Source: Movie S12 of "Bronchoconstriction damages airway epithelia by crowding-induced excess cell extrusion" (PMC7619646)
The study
The authors use living mouse lung slices, live mice and human asthma tissue to ask how airway narrowing affects the epithelium lining the airways, and test drugs that act on the airways or on epithelial signalling.

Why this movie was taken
It is part of the live imaging of mucus in airways. The slice, kept ex vivo, comes from a mouse immune-primed for three weeks with house dust mite (HDM) and shows one bronchiole. It was pre-treated with 10 µg/mL wheat germ agglutinin-350 (WGA, blue) to label mucus, then imaged with 0.5 g/mL methacholine (MCH), a drug that makes airway smooth muscle contract. WGA loading and mucus are uneven, so the authors do not consider the assay very quantitative. Grey appears to be transmitted light. Single panel; printed clock 00:00 to 15:00 (min:sec), 61 frames, so about 15 s apart if evenly spaced. The exact moment of MCH addition is not stated for this movie. Scale bar length not given.

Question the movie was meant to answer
Does the blue WGA signal change in amount or position during MCH exposure, and if so, where and when?

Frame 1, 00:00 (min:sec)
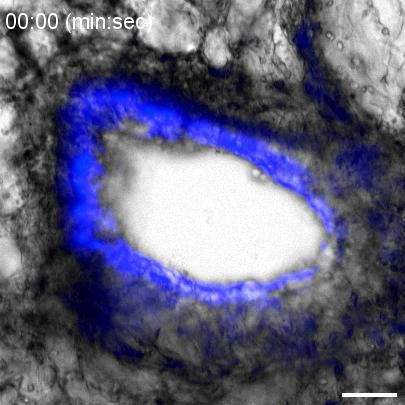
This bronchiole is open, though how much muscle tone it already has cannot be read from one frame: its wide lumen is lined by epithelium that carries a nearly continuous band of WGA-binding sugar. Outside the epithelium, a sleeve of smooth muscle, not resolvable here, sets the airway's calibre, and the surrounding alveolar walls, part of which appear as bright airspaces at the edges, tether it open. Healthy mouse airway secretory cells keep little mucin in store, but allergic inflammation makes them accumulate it, ready for release within minutes of a strong stimulus (PMC3776272); HDM priming probably had that effect here, and inflammatory cells may explain the dense tissue around the airway. Methacholine will activate muscarinic receptors on the muscle, so the wall should squeeze the epithelium inward; cholinergic stimulation also releases mucin, possibly indirectly, through ATP set free as the muscle contracts (PMC3776272). The test is whether mucus then stays in the epithelium, is released or is redistributed.

WGA binds sialic acid and N-acetylglucosamine, and it also stains living airway cilia (PMC7468155), so its signal probably combines mucin with the cilia and glycocalyx. It forms a broad band along one end and the adjoining wall, too deep to be only a surface film, with some unlabelled tissue on its luminal side, and thins to a narrow line with a small gap at the opposite tapered end. That unevenness could reflect secretory-cell distribution, dye access or an obliquely cut wall. The lumen is almost free of label, so no labelled plug is present, and the epithelium shows little of the deep folding expected of strong constriction.

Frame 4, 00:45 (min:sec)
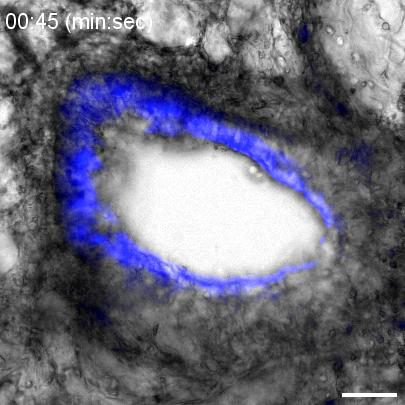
The bronchiole has begun to narrow: its clear lumen loses about 4% of its area in 45 seconds. Both walls shift the same way, carried with the surrounding tissue, but the lower epithelial wall goes further than the upper one, so the gap between them closes slightly, without new deep folds. Early smooth-muscle shortening against the tethering alveoli fits this speed.

WGA falls fastest in the tissue outside the epithelium, where about three quarters of its faint, diffuse signal goes in these first frames. The epithelium loses signal too: the broad end and its outer border dim by roughly a third, while the side strips near the lumen dim by only about a tenth, and the gap at the tapered tip stays. No labelled material is seen to collect in the lumen. The peribronchial tissue is not a mucus-secreting surface, so weakly held WGA is probably washing out there, or the dye is bleaching, and faint signal also drops below visibility first. For the epithelium, mucin release into the bath is a further possibility, because released label could disperse without forming a strand. Display saturation hides some loss in the brightest strips.

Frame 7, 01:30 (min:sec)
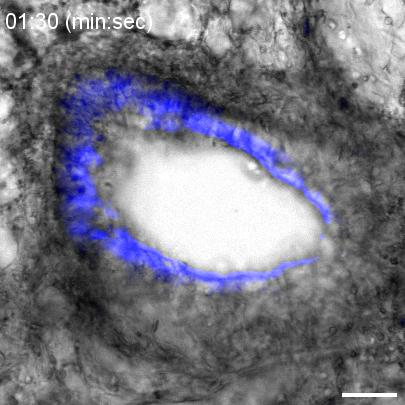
The bronchiole keeps narrowing: its clear lumen is now about 8% smaller than at the start. The lower epithelial wall moves inward further than the opposite wall follows, although the whole tissue is still drifting the same way and accounts for most of the visible shift. The lining gains no new folds. Modest smooth-muscle shortening is the likeliest cause, with the carriage making the two sides look unequal.

WGA loss is now plain in the epithelium. The broad end breaks gradually into patches with small dark gaps, while along the lower wall the diffuse signal beneath the surface recedes, leaving a thinner, sharper line. The brightest lining persists in place. The remaining faint peribronchial label nearly disappears too. Washout or bleaching could thin all of these, perhaps with a focus change, but the patchiness at the broad end would also fit cells emptying mucin at different times. The gaps may simply mark cells that bound less WGA, exposed as weaker signal drops out. No labelled strand or plug enters the lumen, so release is possible but not seen directly.

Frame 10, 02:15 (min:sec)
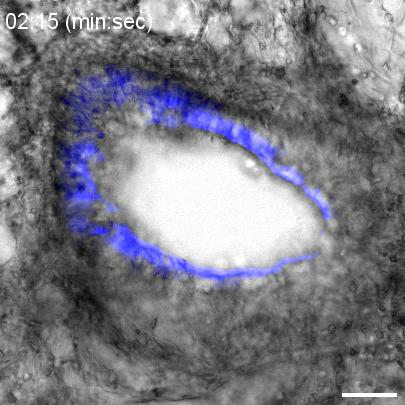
The bronchiole's early narrowing is slowing. Both walls keep shifting the same way by nearly the same distance, so this movement is mostly carriage with the tissue and the gap between them scarcely changes; the clear lumen loses only about 1% more. The smooth muscle, having shortened quickly at first, may already be close to balanced by the tethering alveoli. The epithelium has not buckled into new folds.

WGA continues to decline where it was diffuse: the broad end becomes more mottled, its lower corner dims, and the haze beneath the lower epithelium shrinks further toward the surface line. The bright lining moves with the wall and remains attached, with no labelled material in the lumen. Gradual loss of this kind suits slow mucin release into the fluid, washout or bleaching, and the signal does not yet separate them. Small unlabelled rounded bodies become clearer along the lower luminal edge; they may be bulging cell tops, cells starting to be squeezed out, or structures coming into focus.

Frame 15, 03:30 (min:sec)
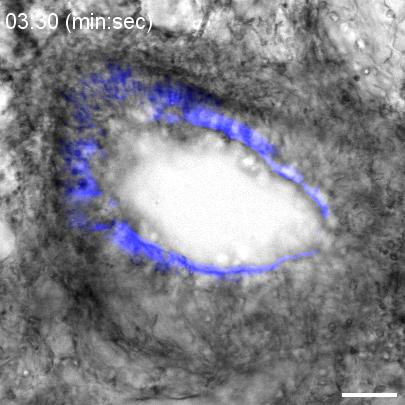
The bronchiole's walls hold their spacing, but its clear lumen shrinks more than its WGA-labelled outline does. Both side walls still drift together with the tissue, while unlabelled, grainy material gradually spreads inside the labelled line, most evidently beneath the upper wall and at the tapered end. Rounded bodies stand out there as well as along the lower edge, so the epithelial surface is becoming more uneven. The earlier narrowing probably crowds the cells, as expected when a lining of fixed area fits a smaller ring, making their tops bulge or starting to squeeze some of them out. A focus change or wall tilting into view could give the same look, and no cell is seen to detach.

WGA keeps fading at the broad end, where the lower corner breaks into faint patches and the remnant at the tapered tip disappears, while the brightest strips stay attached. The new luminal rim carries no obvious label, so WGA-labelled mucus is not seen gathering in the lumen.

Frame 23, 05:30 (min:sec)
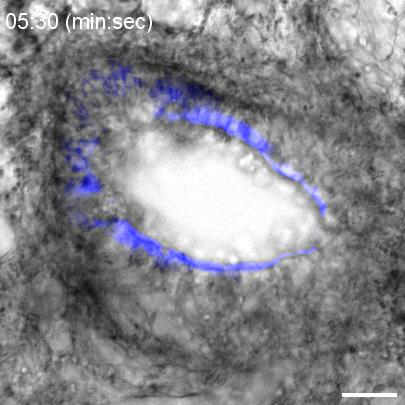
The bronchiole's labelled walls close by only about 1%, and the more telling response is at its epithelial surface. The upper and lower walls both drift a little further the same way, nearly in step. Meanwhile rounded, unlabelled bodies multiply on the luminal side of the WGA line: the cluster along the upper wall gains members reaching into the lumen, and a bumpy layer thickens toward the tapered end. Crowded cells are probably bulging, blebbing or being squeezed out; crowding expels live cells from other epithelia (PMC12571905), and in companion movies of methacholine-treated airways the authors mark similar rounded bodies as extruding cells. None is seen to detach here. Unlabelled secreted droplets, or wall coming into focus, could look similar.

WGA keeps thinning at the broad end, leaving isolated patches, while the strips along both side walls persist. No labelled material accompanies the bodies inward. Mucus secreted from stores that WGA never reached might carry no label, and released label might disperse in the bath, so a dark lumen does not exclude secretion.

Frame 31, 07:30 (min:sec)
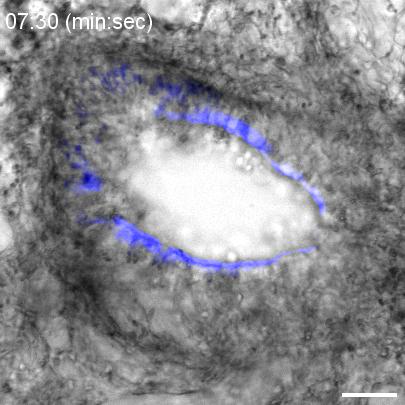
The bronchiole's labelled walls have nearly stopped closing: the lower wall gains only a sliver on the lumen while the upper wall and tapered end almost hold still. If methacholine is acting, the muscle's weak pull is probably close to balanced by the tethering alveoli, or this inflamed airway responds poorly. The clear lumen still loses about 4% of its starting area, because unlabelled material keeps building inside the labelled line.

The rounded luminal bodies still become more numerous, though less dramatically. The small cluster by the upper wall becomes crisper and more compact, and more bodies appear along the lower wall and toward the tapered end, while the larger round body beside the cluster loses definition. Continued bulging or squeezing-out of cells would fit, but mixed sharpening and blurring means a focus change contributes.

WGA disappears mainly from the weak patches at the broad end, which shrink in place to specks around one persistent bright patch. The side strips stay attached, and no labelled material is seen in the lumen. Neighbouring regions are now losing label at different rates, which release or washout from some cells explains more easily than bleaching alone.

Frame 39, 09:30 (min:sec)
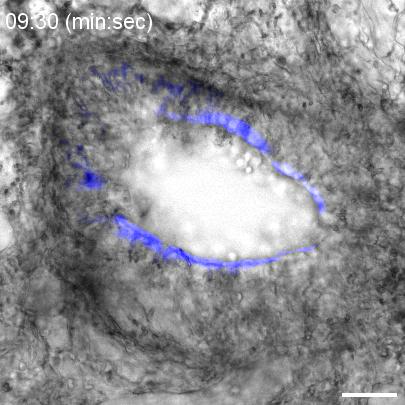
The bronchiole's side walls have essentially stopped moving, but its broad end creeps slightly toward the lumen: the persistent WGA patch and the nearby ends of both side strips shift inward together, while the tapered end holds still. Weak muscle shortening along the airway's long axis could do this, as could slow carriage by the slice. Unlabelled, grainy tissue also hides a little more of the clear lumen at that end. It may be crowded epithelium or an oblique wall tilting into view; fibres outside the airway sharpen too, so focus is probably changing.

The cluster of round bodies by the upper wall stays in place and becomes more distinct. That persistence suits attached blebs, cells held part-way out of the lining, or trapped droplets better than freely drifting debris, but does not separate them.

WGA fades further in the weak patches and outer band along the upper wall, and a small break in the upper strip becomes clearer. The main strips keep their positions, and no labelled material is seen crossing into the lumen; that rules out a visible strand or plug, but not slow release into the surrounding fluid.

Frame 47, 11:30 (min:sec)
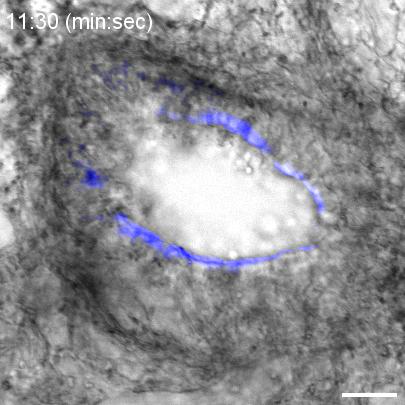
The bronchiole nearly holds its calibre: the side walls barely move, and the broad end only inches inward with its persistent WGA patch. Any muscle contraction is therefore close to a plateau, well short of closure.

The luminal surface remains active or is still shifting through focus. Large, pale round bodies gain clear outlines inside the lower wall near the tapered end, while the cluster by the upper wall stays in place but loses crispness. Swelling apical blebs, cells being squeezed out or unlabelled secreted droplets would fit the first change; the opposite trend in the cluster makes a focus shift at least as likely. One small, dark, unlabelled particle drifts briefly through the lumen near the lower wall, then leaves view; its source cannot be seen, so it is not evidence of cell shedding.

WGA thins further in the outer band and the specks at the broad end, and the upper strip's weak end breaks up where it lies. The main strips remain attached and no label is seen in the lumen. The outer band keeps losing a large share of its signal while the persistent patch loses little, so one uniform rate of bleaching does not account for the pattern; uneven mucin release or washout could.

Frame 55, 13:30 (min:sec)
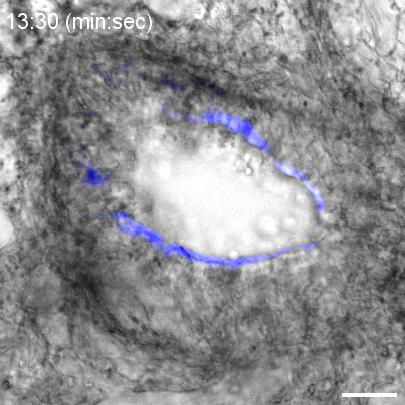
The bronchiole is holding close to a plateau: neither side wall advances more than marginally, the tapered end stays put, and the lining gains no new folds. Any methacholine-driven muscle force is now probably balanced by the surrounding tissue, with the airway still wide open.

The only slow change is at the broad end, where a faint, unlabelled shadow inside the lower wall extends slightly further over the clear lumen. Out-of-focus epithelium tilting into view is the likeliest cause; unlabelled mucus is possible but cannot be distinguished here. The round bodies by the upper wall and near the tapered end keep their positions, which suits attached blebs, cells still held by the lining or trapped droplets, and argues against free flow at this surface.

WGA fades a little more in the outer band and the weak specks at the broad end, while the persistent patch and both main strips remain where they were. Label is therefore still leaving particular regions, slowly and without visible transport into the lumen; release that disperses, washout and bleaching could all contribute.

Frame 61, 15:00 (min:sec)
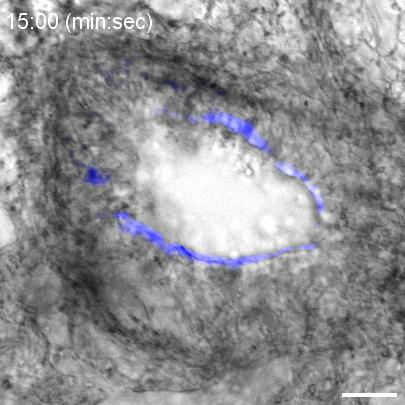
The bronchiole ends the movie near its plateau: the side walls and tapered end almost stay put, and no new folds form. Only the broad end still changes, where unlabelled, grainy tissue covers slightly more of the clear lumen, probably epithelium tilting or drifting into focus. The round bodies along the upper wall and near the tapered end keep their places, so they are probably held at the surface, as blebs, cells part-way squeezed out or trapped droplets.

WGA fades marginally in the outer band and weak specks, while the persistent patch and main strips remain. Over the full 15 minutes about nine tenths of the displayed signal is lost, two thirds of it by 02:15, most completely at the broad end and in diffuse areas, and it is not seen collecting in the lumen. Regions that looked similarly bright early on end up very different, and a companion slice pretreated with gadolinium keeps more than half its signal over the same time. Release of mucin that disperses in the fluid is therefore a strong candidate for part of the epithelial loss; bleaching, washout and focus drift probably add to it, and this movie alone cannot divide them.

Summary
In a bronchiole, methacholine acts on muscarinic receptors to shorten smooth muscle, which squeezes the epithelium against the pull of surrounding alveoli. Secretory cells swollen with mucin by allergic inflammation can release it within minutes (PMC3776272). Here the airway narrowed early and modestly. The clear lumen lost about 8% of its area in the first 90 seconds and about a fifth by 15:00. Both side walls also drifted the same way with the tissue, mostly before 05:30. The gap between them closed by only a few percent early on, held from 01:30 to 03:30, then crept closed to about 6 to 8% by the end, so the airway stayed open. Most of the later loss of clear lumen came from unlabelled grainy tissue and rounded bodies building inside the labelled line from about 02:15, most obviously by 05:30.

WGA, probably bound to mucin, cilia and glycocalyx, had almost left the peribronchial tissue by 01:30. The broad end broke into patches by 05:30 and specks by 11:30, while strips along both side walls persisted to 15:00.

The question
Yes for amount; no clear movement for position. About 40% of the displayed WGA signal is gone by 00:45, two thirds by 02:15 and nine tenths by 15:00. It goes first from peribronchial tissue (00:00 to 01:30), and from the broad end and the outer band of the upper wall throughout, most of it by 11:30. By 15:00 the two side strips, now thinner and with a break in the upper one, and one patch remain. They shift only with the wall, and no labelled strand or plug is seen in the lumen.

The authors' legend reads this loss as mucus secreted from the epithelium. Two observations support a share for secretion: similarly bright regions lose label at very different rates, which uniform bleaching does not explain, and a gadolinium-pretreated companion slice keeps about 56% of its signal over 15 minutes, against 9% here. A second companion movie also loses about 90%, again without a labelled strand in the lumen, so a dark lumen does not exclude release. The fractions are approximate, because faint signal falls below the display limit and bright signal saturates, especially in the gadolinium slice. Washout, some bleaching and focus drift remain possible, since there is no vehicle-treated slice. Methacholine was given at 00:00 in the gadolinium movie; the early narrowing here suggests similar timing.

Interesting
1. Rounded, unlabelled bodies appear luminal to the WGA line (a pair at 00:00, more by 05:30 and 07:30) and hold position to 15:00. In companion movies the authors mark similar bodies as extruding cells, which is the leading reading here; apical blebs or unlabelled mucus droplets remain possible. Confidence is moderate that they are at the surface, low on identity. Membrane and nuclear dyes, z-stacks and WGA re-staining at the end would separate these.

2. WGA persists along the side walls but disappears from most of the broad end. The strips may hold tethered mucin, glycocalyx or cilia, which WGA stains in living airway (PMC7468155), while the lost label was releasable mucin; or the strips are simply seen edge-on, making the signal stronger. Confidence is low. Test with MUC5AC/MUC5B and cilia staining, sialidase treatment, and z-stacks with vehicle and no-illumination controls.

3. The HDM-primed airway narrows only modestly. It could have been partly contracted already, be stiffened by surrounding inflamed tissue, or have lost muscle responsiveness; in another HDM model, airways in slices were less sensitive to methacholine (PMC12400833). Confidence is low, from one airway. Test by imaging a timed baseline, then dosing methacholine in steps and adding a relaxant, alongside unprimed slices.

